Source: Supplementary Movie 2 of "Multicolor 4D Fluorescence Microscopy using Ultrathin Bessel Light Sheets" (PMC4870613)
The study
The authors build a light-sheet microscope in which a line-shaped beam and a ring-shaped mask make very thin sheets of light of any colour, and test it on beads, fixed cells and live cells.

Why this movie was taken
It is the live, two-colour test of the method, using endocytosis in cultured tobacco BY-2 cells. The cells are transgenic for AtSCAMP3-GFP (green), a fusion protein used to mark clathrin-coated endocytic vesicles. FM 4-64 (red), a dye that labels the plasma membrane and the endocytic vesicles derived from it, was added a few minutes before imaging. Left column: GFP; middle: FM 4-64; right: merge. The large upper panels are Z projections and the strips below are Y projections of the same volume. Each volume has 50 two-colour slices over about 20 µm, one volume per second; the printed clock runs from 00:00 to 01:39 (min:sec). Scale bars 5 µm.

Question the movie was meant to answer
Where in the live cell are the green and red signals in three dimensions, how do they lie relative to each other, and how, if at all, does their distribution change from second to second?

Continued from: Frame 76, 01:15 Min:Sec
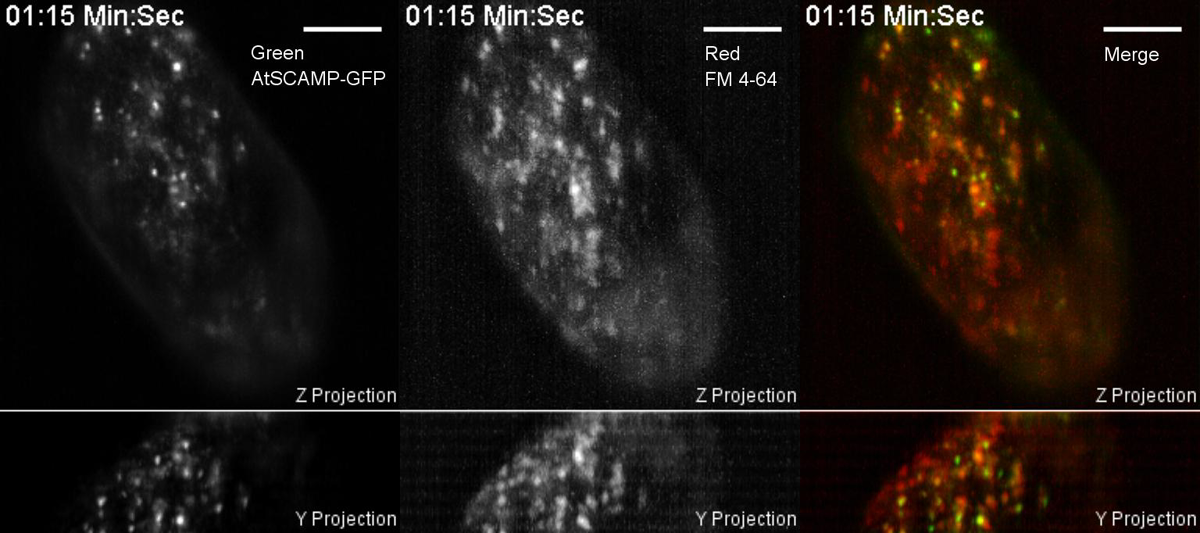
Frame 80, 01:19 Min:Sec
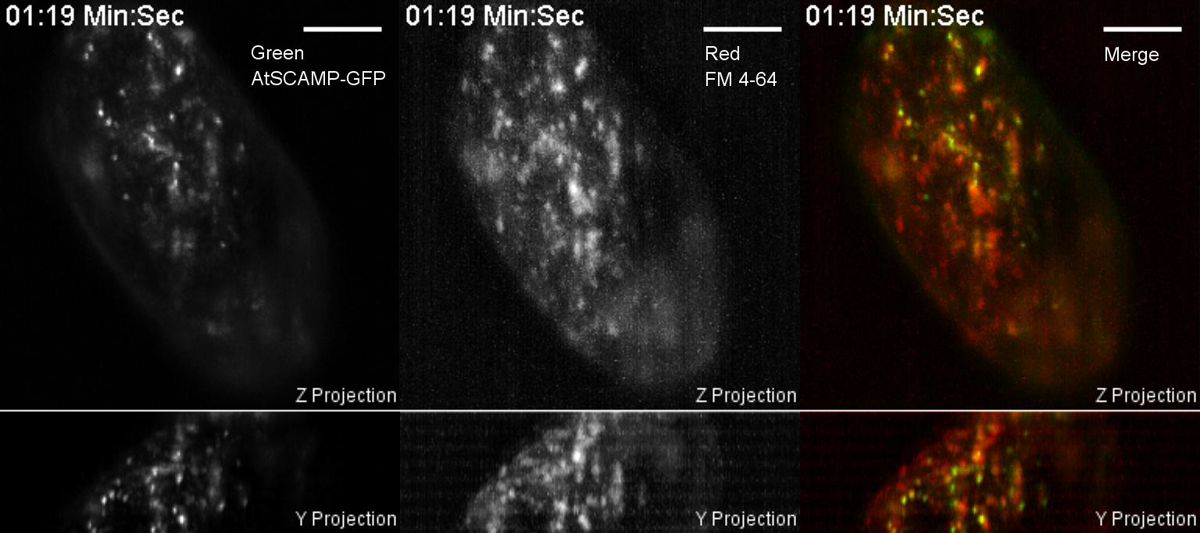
The cell is sending SCAMP3 compartments into and out of the area around the dye clump at once, so the clump behaves more like a traffic junction than a final destination. A small punctum leaves the clump's edge and follows the dye-poor region toward the far end, covering nearly 4 µm in 4 seconds. It goes in bursts, about 1.1, 0.3, 1.6 and 0.8 µm in successive seconds, which fits intermittent myosin engagement on the earlier route.

Meanwhile, double-labelled puncta draw into a file that bends at the clump's head, clearest by 01:19. This repeats the converging arrangement seen before and supports a lasting track there. The dye-poor punctum parked beside the clump stays until 01:17, then disappears from that spot; a faint pair about 2.5 µm toward the near flank at 01:18 may include it.

Beyond the clump, SCAMP3 becomes clearer beside the dye bar, as two short parallel rows, probably arrivals or a depth change. SCAMP3 is by now clearly more spread out than at the start: more separate puncta are visible and they reach both flanks, while FM 4-64 keeps its overall spread. The clump and most far-flank puncta stay put.

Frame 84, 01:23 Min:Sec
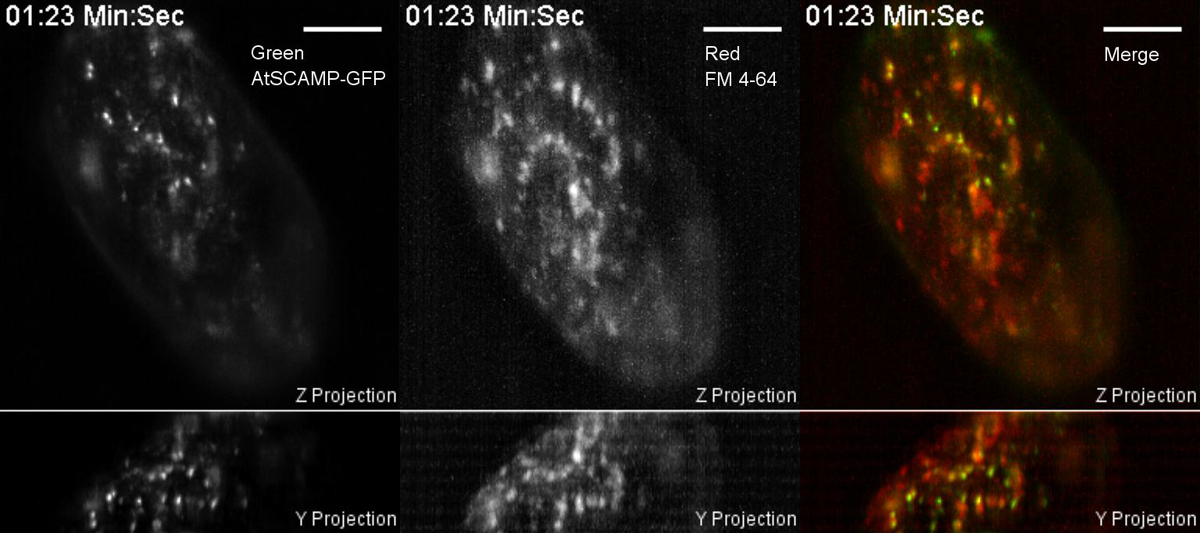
The cell now folds up the bent file at the dye clump's head while moving SCAMP3 compartments along other routes. The file's last members draw into a side-by-side pair by 01:21, about 0.7 µm apart, and wait there without visibly merging, again favouring queuing over fusion. A double-labelled punctum passes the clump instead, covering nearly 4 µm in 4 seconds in uneven steps toward the dye-rich row on the dye-poor side. Another from the adjacent cell end advances more steadily, at roughly 0.5 µm per second. Such different speeds fit individual myosin engagement.

A compact FM 4-64 body with only faint SCAMP3 also sets off, crossing the space inside the dye arch toward the near flank at up to 0.9 µm per second. Dye-rich compartments are therefore not all stationary.

By 01:23 two more SCAMP3 puncta bridge the gap between the parked near-flank pair and the central group, completing a chain beside the arch, which probably follows a curved strand or an organelle's border. A diffuse patch in both markers brightens at the near flank, at the innermost edge of the imaged depth, so compartments there are probably arriving from outside the volume. The far-bound punctum jumps about 2 µm by 01:21, then slows; its identity is uncertain. The large clump holds its place.

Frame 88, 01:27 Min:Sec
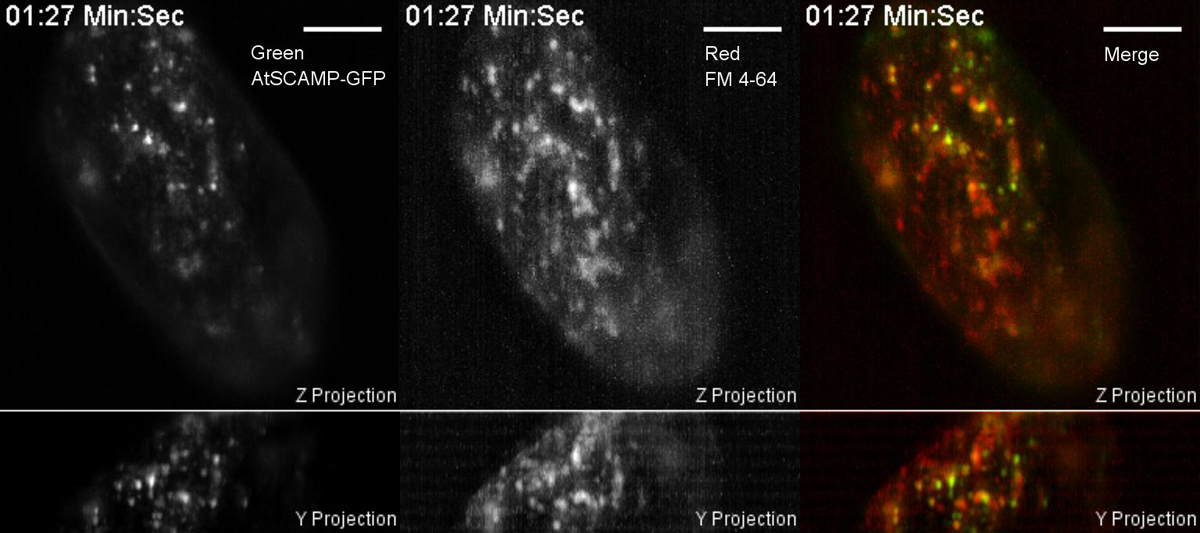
The cell is now pulling the SCAMP3 chain apart again, concentrating its middle and releasing its near-flank end. The central puncta draw into a bright, double-labelled group by about 01:24 and hold there, while the near-flank puncta, parked until now, creep inward by about 1 µm. The FM 4-64 arch beside them outlasts this regrouping, which supports a lasting strand or organelle border beneath changing traffic.

SCAMP3 also becomes clearer along the dye-rich row on the dye-poor side, which straightens and extends about 1 µm toward the far end. The double-labelled punctum that had passed the clump now travels along this row at 0.3 to 0.5 µm per second and sits at its tip by 01:27, so the row probably marks a track. Others line up across the gap to the pair still waiting at the clump's head, perhaps a cross-link between routes.

The compact FM 4-64 body that crossed inside the arch moves through its near-flank arm and on toward the flank at roughly 0.5 µm per second, until it dims. Its SCAMP3 signal stays weak, so some dye-rich compartments travel without much SCAMP3. Toward the adjacent end, two dye-rich bodies meet in a bowl shape; contact or fusion cannot be distinguished. The large clump stays put.

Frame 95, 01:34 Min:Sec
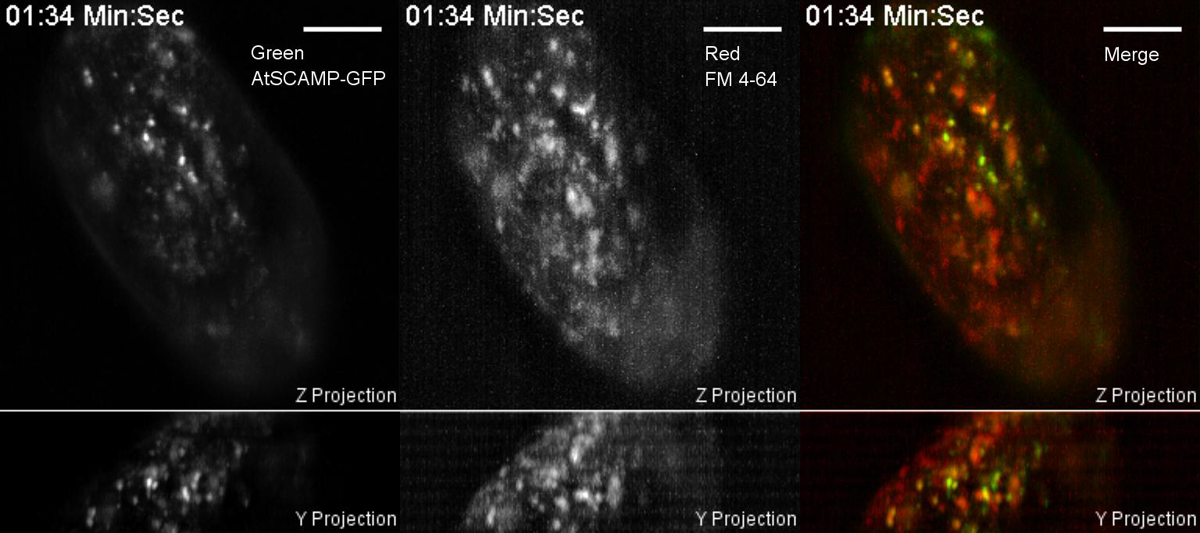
The cell is now sending SCAMP3 compartments from its central group down a diagonal route past the clump's head, without emptying the group. The tail lengthens into a beaded file by 01:28 to 01:30. Bright puncta then gather at its leading end: one settles about 2.7 µm from the central pair, while the tip creeps on at roughly 0.3 to 0.5 µm per second and is about 4 µm away by 01:34. The original pair stays put. This fits track-guided movement with some members tethered or queuing behind a slow leader. Arrival from another depth could also contribute.

The leading puncta look poorer in FM 4-64 than the central group, but much of that difference comes from the dye arch lying under the group. Measured above their surroundings, both carry dye in broadly similar proportion to SCAMP3, so one double-labelled population could supply the whole file.

The cross-link suggested at 01:27 breaks up within a second, so it was at most transient traffic. A punctum, probably the one from the row's tip, jumps about 1 µm sideways, pauses until about 01:31, then moves toward the far end, covering about 1 µm in the last second. The large FM 4-64 clump keeps its place, while another beyond it loosens.

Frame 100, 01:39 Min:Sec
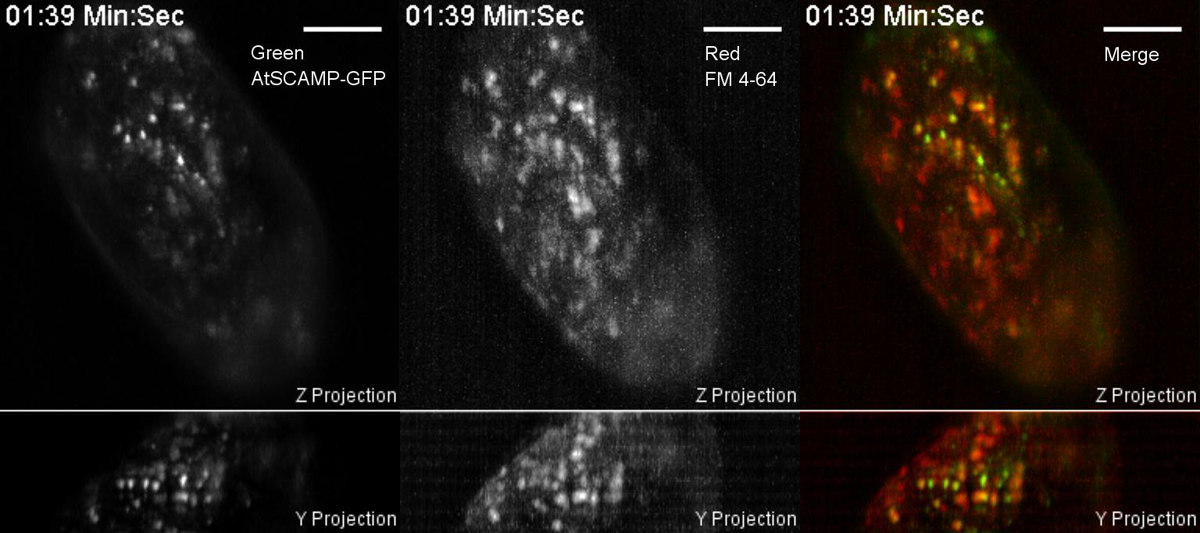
The cell is now redistributing the central SCAMP3 group along both arms of the route, leaving a curved, beaded chain about 6 µm long. The leading end stays close to where it had slowed, but its tight cluster opens into separate puncta by 01:36 to 01:38. On the near-flank side, the bright pair gives way to a short row reaching about 1 µm farther outward by 01:39. In the Y projection many of these puncta lie at nearly one depth, which supports a shared strand or organelle surface over chance overlap in the Z projection. A faint SCAMP3 trail also reaches toward the far end, probably along the earlier route.

FM 4-64 accompanies members of both arms in unequal amounts, with no clear step from one arm to the other. The large dye clump stays put, while the one beyond it continues to loosen. Over the movie, individual compartments move within seconds and FM 4-64 stays equally widespread. SCAMP3 stays in the same half of the cell, but has spread from one compact cluster into more, separate puncta over a wider area. The movie shows sorting and traffic, not a visible uptake step.

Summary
A tobacco BY-2 cell is sorting and moving membrane it has already internalised. FM 4-64 normally enters by endocytosis, so its many internal bodies at 00:00 show that uptake began before imaging. AtSCAMP3-GFP marks a smaller set of compartments, most of them dye-loaded and probably early endosomes (trans-Golgi network) or vesicle clusters.

The SCAMP3 compartments repeatedly gather, string into files and disperse. They cluster at 00:00, form a moving chain by 00:07, regroup by 00:16 and diverge by 00:32. They regather at 00:37, and by 00:53 form a short-lived rod with dye-rich bodies that breaks up by 00:58. A bent file forms at the dye clump at 01:19, and a curved chain about 6 µm long ends the movie at 01:39.

Runs mostly cover 0.3–1.7 µm per second, up to about 2 µm, beside parked neighbours and a nearly stationary dye clump. Myosin moving compartments along actin is the likeliest cause, though neither is labelled and local streaming may contribute. In Arabidopsis, acto-myosin inhibitors slow or stop trans-Golgi-network vesicles (PMC4180857), and loss of three myosins XI slows SCAMP2 vesicles (PMC3432474).

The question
The movie answers this largely. FM 4-64 occupies bodies along much of the cell, while SCAMP3 lies mainly in one half and, in the Y projection, initially inward of dye-only bodies at the cell edge (00:00). About nine in ten SCAMP3 puncta coincide with an FM 4-64 body, against about three in ten when the channels are displaced, whereas only about three in ten dye bodies carry SCAMP3. Shared movement (00:07, 00:16) also argues against chance overlap, and a few dye-poor SCAMP3 puncta (01:08) show that the overlap is not just signal leaking between channels.

Positions change each second. FM 4-64 keeps its overall spread, but SCAMP3 disperses: its root-mean-square spread in the Z projection rises from about 2.5 µm in the first 10 seconds to 3.9 µm at 01:10–01:19, then 3.3 µm at the end, and about half as many puncta again become visible. Some may have entered from outside the imaged depth. Projections, crowding, weaker signal on the far side and one-second sampling leave exact overlap, individual identities, vesicle formation and fusion unresolved.

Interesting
First, SCAMP3 compartments reuse routes, especially at the clump's head (00:53, 01:10, 01:19) and along the dye-poor region. A persistent actin junction could direct this traffic. I am moderately confident of the reuse, less of actin. Label actin with Lifeact, and compare latrunculin B or myosin inhibition with controls.

Second, a dye-poor SCAMP3 compartment appears to travel in contact with a dye-rich one from 00:55, and they part by 01:04 still unequal in dye. In other plant work the trans-Golgi network includes Golgi-associated and Golgi-independent, probably secretory, forms (PMC9188535), so these could be distinct populations, or differ only in dye exposure. Confidence is low to moderate, because tracking is uncertain. Track them in full 3D with markers for Golgi, both network forms and multivesicular bodies, and follow dye loading over time.

Third, the large dye clump stays put while compartments come and go, although at least one dye-rich body with little SCAMP3 runs nearly 4 µm (01:19–01:26). The clump could be tethered endosomes, or bodies crowded against the vacuole or nucleus. Late endosomes seem less likely if BY-2 resembles Arabidopsis roots, where FM 4-64 reached them only after about 15 minutes (PMC4180857), because the dye was added only a few minutes earlier. I am confident it is nearly immobile, but not of its identity. Test with RAB and tonoplast markers, then correlative electron microscopy.

